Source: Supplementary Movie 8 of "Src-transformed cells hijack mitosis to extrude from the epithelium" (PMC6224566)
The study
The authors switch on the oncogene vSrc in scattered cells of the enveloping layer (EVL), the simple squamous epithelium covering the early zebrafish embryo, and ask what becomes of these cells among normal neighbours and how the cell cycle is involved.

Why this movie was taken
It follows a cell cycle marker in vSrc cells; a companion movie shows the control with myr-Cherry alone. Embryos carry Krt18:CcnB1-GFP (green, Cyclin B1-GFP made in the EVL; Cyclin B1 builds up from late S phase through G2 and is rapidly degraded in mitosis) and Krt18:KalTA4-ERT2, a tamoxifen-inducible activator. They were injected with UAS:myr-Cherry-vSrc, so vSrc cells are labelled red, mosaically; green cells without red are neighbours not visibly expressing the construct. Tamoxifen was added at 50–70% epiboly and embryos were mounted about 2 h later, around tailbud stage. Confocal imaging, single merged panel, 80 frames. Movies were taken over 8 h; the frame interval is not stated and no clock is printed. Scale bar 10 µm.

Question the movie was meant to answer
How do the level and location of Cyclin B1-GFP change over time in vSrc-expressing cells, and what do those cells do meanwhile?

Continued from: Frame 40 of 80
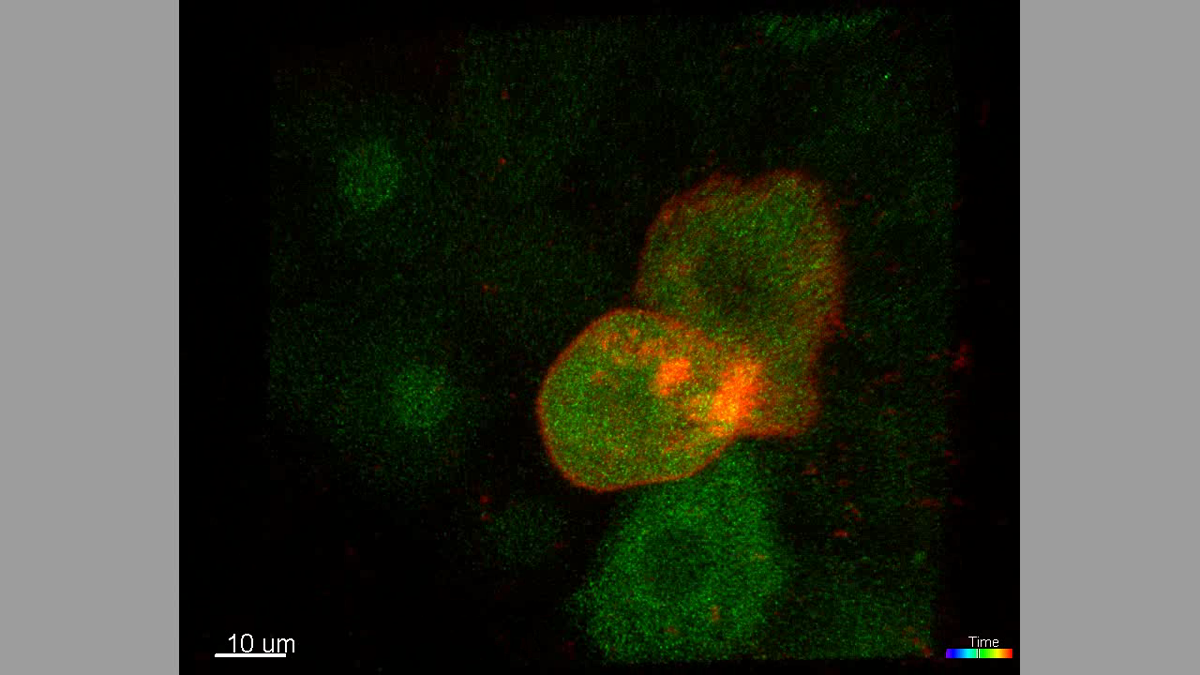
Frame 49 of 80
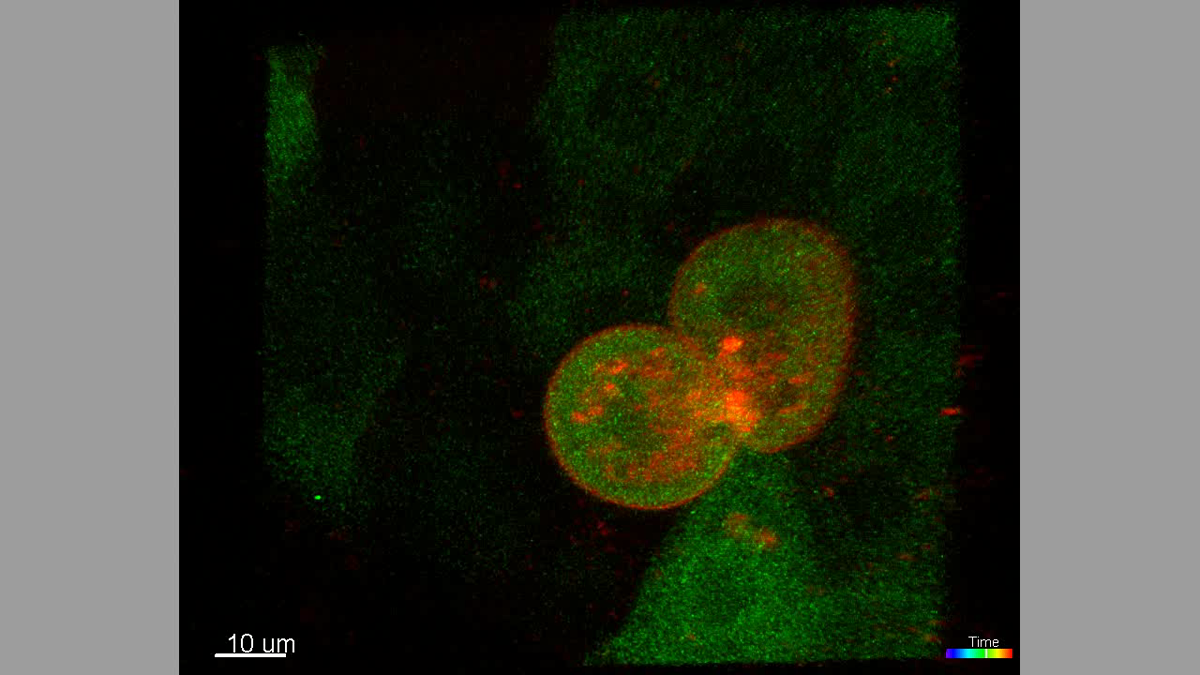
Both vSrc cells now lose their remaining corners and become smooth and domed, the one with more Cyclin B1 almost circular, about 33 µm across, by frames 45–49. Cortical tension probably now outweighs lateral anchorage, as expected for cells losing their hold on the sheet. This fits early extrusion, but detachment is not shown. Nuclei of some neighbours fade after frame 43, yet others, including the lower neighbour's, stay clear, so the fading probably reflects the end of their post-mitotic cyclin signal or local depth rather than the pair leaving the plane.

Cyclin B1 remains diffuse, with a dark nuclear area in both cells through frame 47 and fainter in the rounder cell at frame 49, so this is still not evident mitotic rounding. The partner's single Cyclin B1 spot persists beside its nucleus. The membrane-rich band breaks into smaller bodies along their contact, while puncta disperse through the rounder cell, suggesting fold disassembly and vesicle redistribution.

Small myr-Cherry bodies appear over or within the lower neighbour at frame 43 and move away from the pair, two by frame 49. They are probably shed or torn membrane fragments, possibly engulfed.

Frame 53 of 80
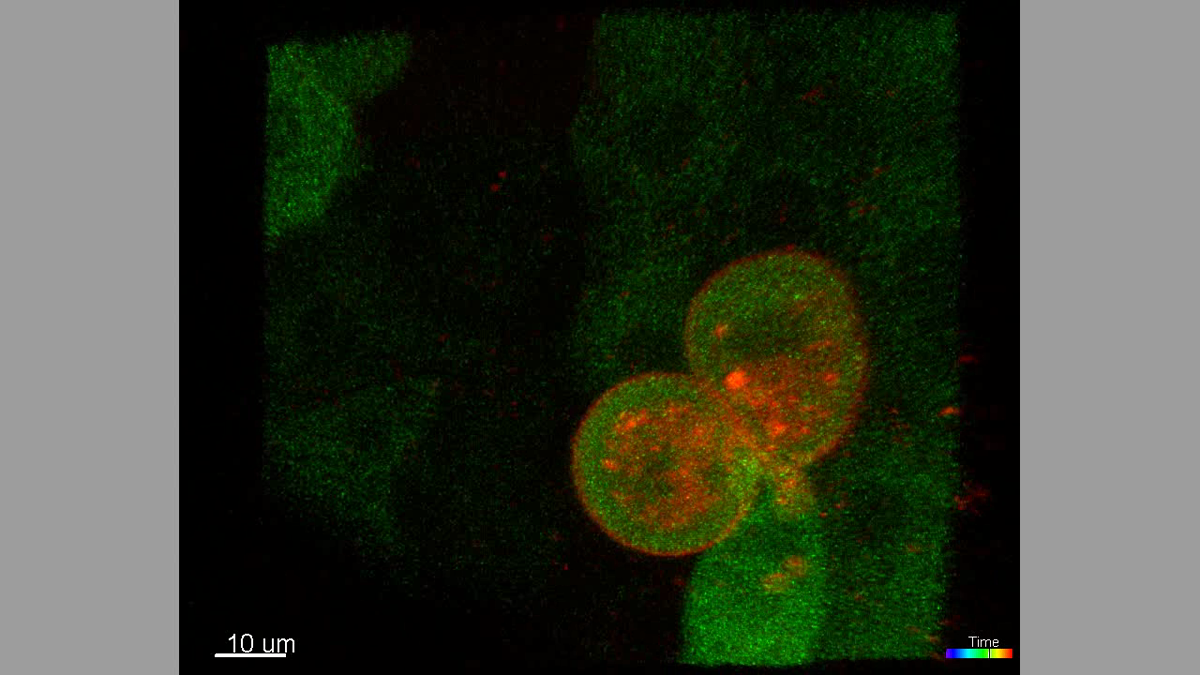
The vSrc pair holds its rounded state: the cell with more Cyclin B1 stays almost circular through all five frames, rather than cycling back to a cornered shape. Cortical tension therefore probably continues to outweigh lateral anchorage. Cyclin B1 remains diffuse in both cells, with neither a nuclear shift nor sudden loss. The partner keeps a clear dark nucleus, and myr-Cherry puncta still surround a fainter dark center in the rounder cell, arguing against mitotic rounding.

The contact's lower membrane-rich body spreads and dims by frames 51–52, then a GFP-containing lobe projects from the partner's base over or beside the lower neighbour by frame 53. It may be a new bleb, or a remaining attachment stretched as the cells round.

The two myr-Cherry bodies rotate around each other but stay within the lower neighbour's outline as it shifts, favouring engulfed or stuck fragments. That neighbour narrows and brightens modestly, from cyclin accumulation or thickening; its dark nucleus remains until frame 52. Neither vSrc cell has visibly detached.

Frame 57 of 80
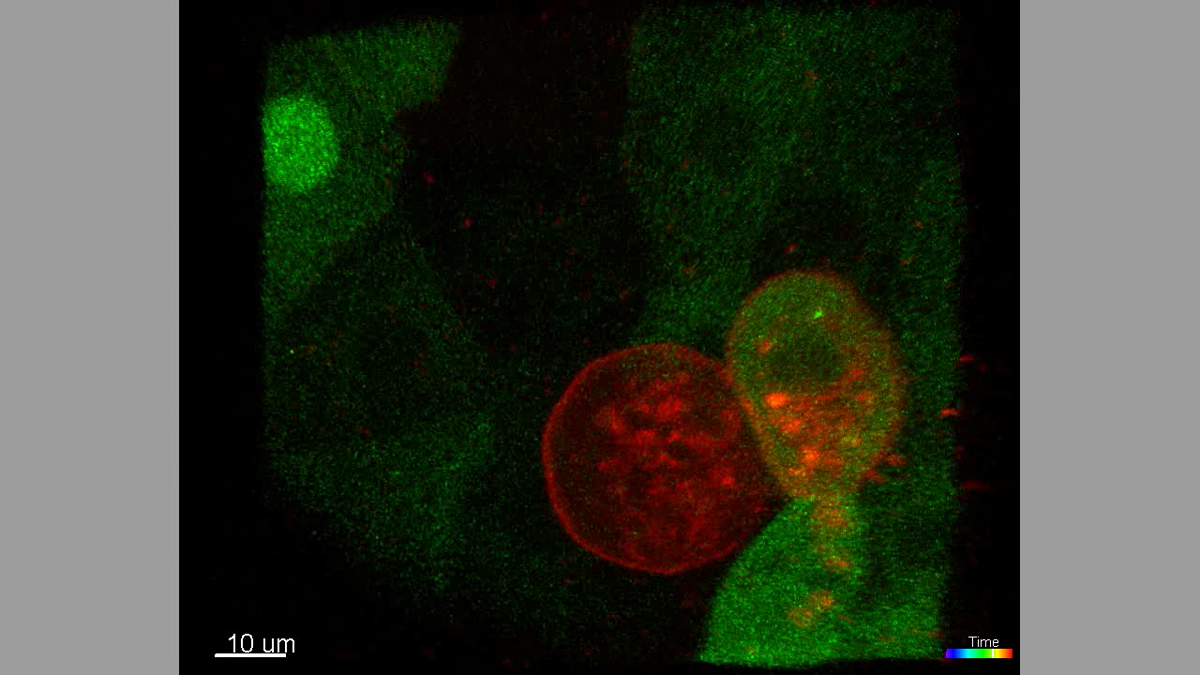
The rounder vSrc cell abruptly loses its Cyclin B1-GFP. The protein is still diffuse at frame 54, and at frame 55, one interval later, nothing is left above the surrounding tissue, while myr-Cherry stays on its rim and internal membranes. The cell swells as it empties, from about 33 µm across to 39 µm at frame 55 and 41 µm by frame 57. Nuclear entry, spindle labelling and a furrow are all absent. Sudden leakage of soluble protein from a lysing or permeable cell fits best; very fast APC/C destruction in a mitosis hidden between frames is the alternative, but would not explain the swelling. Now that it is empty, a neighbour's cytoplasm shows inside its outline, so the cell probably lies over or under part of the sheet.

A neighbour without visible vSrc gives the contrast: bright Cyclin B1 spots, probably centrosomes, at frame 56 precede nuclear accumulation to about three times the cytoplasm at frame 57, as in prophase.

The vSrc partner keeps diffuse Cyclin B1 around a clear nucleus. It is brighter than when it was spread out, largely because it is compact. Its GFP spot beside the nucleus, a possible centrosome, has persisted since long before, so it does not by itself announce mitosis. Its base tapers as the basal lobe separates into bodies over or within the lower neighbour.

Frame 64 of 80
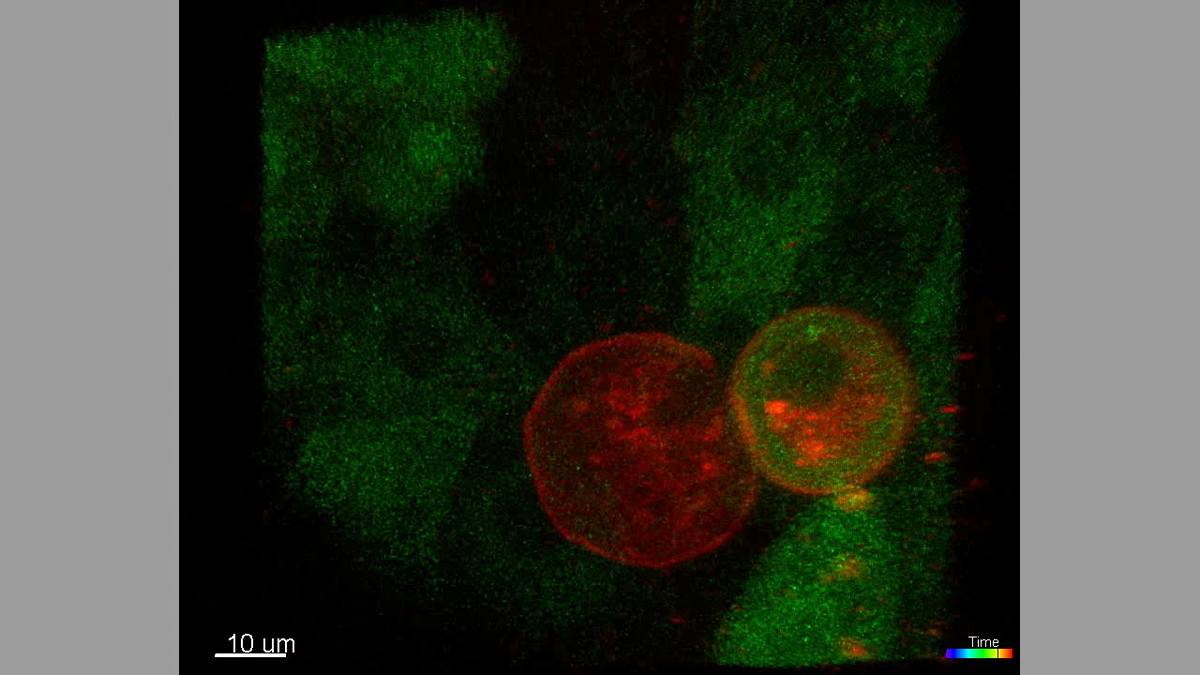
The neighbour without visible vSrc runs through an ordinary division. Its nuclear Cyclin B1 shrinks to a compact mass at frame 58, probably as the envelope breaks down, and is spreading through the cell at frame 59. A cleft separates two daughters by frame 62, with a weakly labelled nucleus in one by frame 64.

The vSrc cell that lost its cyclin does none of this: it stays large and round, without furrow or recovery, and its internal membranes grow more diffuse. Even this neighbour's daughters keep visible GFP after exit, so the near-total, one-step loss favours lysis or death over mitotic exit, although exit without division remains possible. Signal from neighbours now crosses its outline, and by frame 64 a neighbour's dark nucleus lies partly inside its edge. Since Cyclin B1-GFP is made in the enveloping layer, the sheet apparently extends over or under this cell, which supports extrusion without saying in which direction.

Its partner rounds from a pear to a near-circle by frames 61–64 as its tapered base retracts, leaving membrane bodies strung over or within the lower neighbour. This suggests its last visible tether is giving way. It keeps Cyclin B1 around a dark nucleus, and its GFP spot persists without nuclear entry, so this rounding looks like interphase, probably G2.

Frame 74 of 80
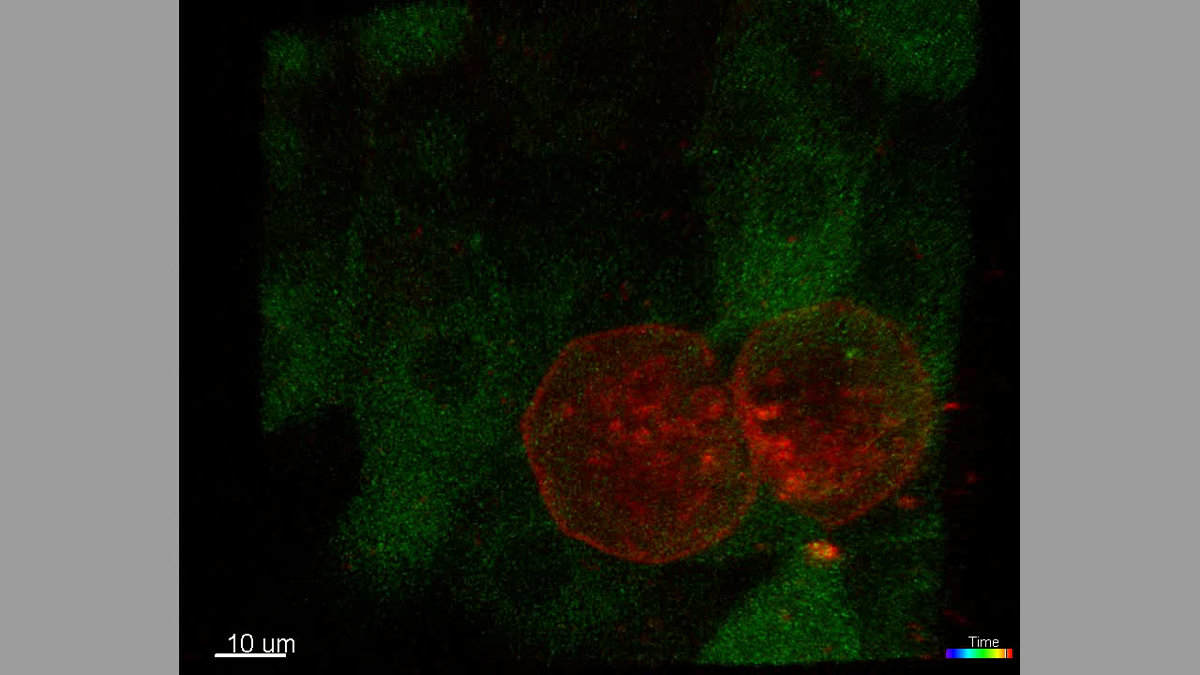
The second vSrc cell now repeats the first one's fate. It stays round through frame 72, begins to empty at frame 73 and by frame 74 has lost its diffuse Cyclin B1-GFP while widening by roughly a fifth; neighbours keep theirs.

Nuclear exclusion fails first. Through frame 67 the nucleus holds about 0.6–0.7 of the cytoplasmic signal; by frames 71–72 the two are equal, although myr-Cherry membranes still outline a dark nucleus. At frame 73 the cytoplasm has largely emptied while GFP lingers in the nuclear area, and at frame 74 that is gone too. Cyclin B1 may be entering the nucleus at last, weakly and late, or the envelope may be turning leaky as the cell fails. The entry is far short of the threefold nuclear excess in a dividing neighbour. Emptying of the cytoplasm before the nucleus, with swelling, fits leakage of soluble protein better than a normal mitotic exit, though destruction confined to the cytoplasm cannot be excluded.

Its GFP spot lengthens into a short rod by frames 69–72, possibly a separating centrosome pair, and outlasts the diffuse pool, as bound protein would. No bar or furrow appears.

The membrane body at its base separates by frames 72–74, so that visible tether has gone. The first cell remains round, cyclin-poor and undivided.

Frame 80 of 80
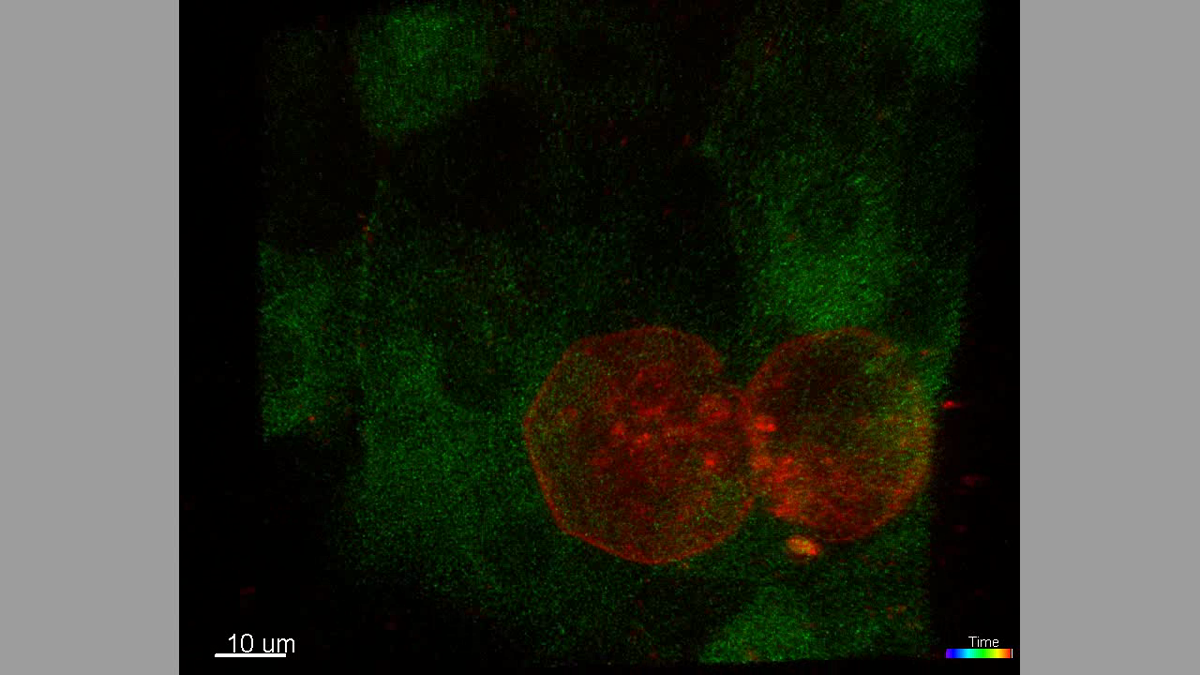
The second vSrc cell stays empty of Cyclin B1 without dividing. Its bright spot fades between frames 76 and 78, so the bound pool outlasted the diffuse one only briefly, and the cell shrinks back slightly after its swelling. The faint GFP inside both vSrc outlines, including along the second cell's outer side at frames 79–80, rises and falls with the tissue next to it, so it is probably neighbour signal rather than recovered protein. Continuous neighbour cytoplasm with dark nuclei now runs across the ground the pair occupies. Since the reporter is made in the enveloping layer, the two cells probably lie over or under a sheet that has closed across their place; the direction is unseen.

Both cells keep continuous rims and stay paired, and the first shows distinct, ring-like vesicles. Such outlines argue against gross disintegration, but a permeable, dying cell could look the same. Neighbours without visible vSrc retain cyclin, and one rounds into a bright ball at frame 77, probably entering mitosis, so the loss is not tissue-wide.

Over the movie, then, both vSrc cells round while Cyclin B1 is still cytoplasmic, apparently in G2, and lose it abruptly without spindle or furrow. Leakage from failing, extruded cells explains this most simply; an abortive mitosis is not excluded.

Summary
The enveloping layer stays continuous while its cells cycle: Cyclin B1 builds up in the cytoplasm, enters the nucleus at prophase, spreads through the cell as the envelope breaks down and is destroyed over several frames at mitotic exit. Times assume 80 frames evenly span 8 h (about 6 min each). Three neighbours without visible vSrc divide, with furrows or clefts by frames 10 (about 1 h), 30–32 (about 3 h) and 62 (about 6 h). The last follows the full sequence: nuclear Cyclin B1 at frame 57, a compact mass at 58, diffuse at 59, then two daughters.

Two adjoining vSrc cells start broad. Until about frame 40 (4 h) they repeatedly extend and retract, keeping diffuse Cyclin B1 around dark nuclei. From frames 45–49 the first stays nearly circular, probably as cortical tension overcomes anchorage. It loses all detectable Cyclin B1 between frames 54 and 55 (about 5.4 h) and swells from 33 to 41 µm across. Its partner collapses by about 40% in area at frames 38–40, rounds fully by frames 61–64 and empties between frames 72 and 74 (about 7.3 h), also swelling. Neither divides. Once they are empty, neighbouring enveloping-layer cells show across their outlines, so both probably lie over or under the sheet; the direction was not visible.

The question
Both vSrc cells hold Cyclin B1 in the cytoplasm while they contract and round (frames 27, 38, 49), so rounding happens before any mitotic relocation, apparently in G2. The partner looks brighter after frame 40, but its summed signal does not rise, so contraction concentrates the protein; its cycle phase at the start is uncertain. Each cell then loses the protein within one or two frames, without spindle or furrow. The first shows no nuclear entry at all. In the second the nucleus only reaches the cytoplasmic level at frames 71–72, against threefold enrichment in a dividing neighbour, and at frame 73 the cytoplasm empties before the nucleus. Dividing neighbours need at least four frames from nuclear entry to furrow and keep some cyclin afterwards. The simplest reading is rounding and extrusion in a G2-like state, then leakage of soluble protein from failing cells. A brief abortive mitosis with APC/C destruction is possible but less well supported. Two cells, no chromosome marker and no side view limit this.

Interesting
Rounding precedes Cyclin B1 loss by roughly 6–10 frames in both cells, while a nucleus is still at least partly discernible. vSrc may borrow the cortical machinery of mitotic rounding without entering mitosis. In a companion movie a vSrc cell with H2B-GFP also rounds with its nucleus still single and rounded. I am moderately confident. Image myosin and histone reporters in side view, and block Cdk1 to see whether rounding persists.

The partner carries one small Cyclin B1 spot from about frame 27 to 77, some 5 h, without strong nuclear entry; a dividing neighbour shows bright spots just one frame before nuclear entry. If the spot is a centrosome, the cell may be held before mitosis. Confidence is low. Add a centrosome marker and a Cdk1 activity sensor, and a membrane-impermeant dye to test whether the final loss is leakage.

A membrane-rich fold forms between the vSrc cells, and membrane bodies remain over or within the lower neighbour as the partner's base retracts. The study's side-view movie shows a vSrc cell rising above the sheet and pinching off a piece below it, so these bodies may be basal fragments; but a myr-Cherry body also sits in an unlabelled neighbour in the control, so shedding alone is not specific to vSrc. Label neighbour membranes and endosomes, and image E-cadherin at the contact.

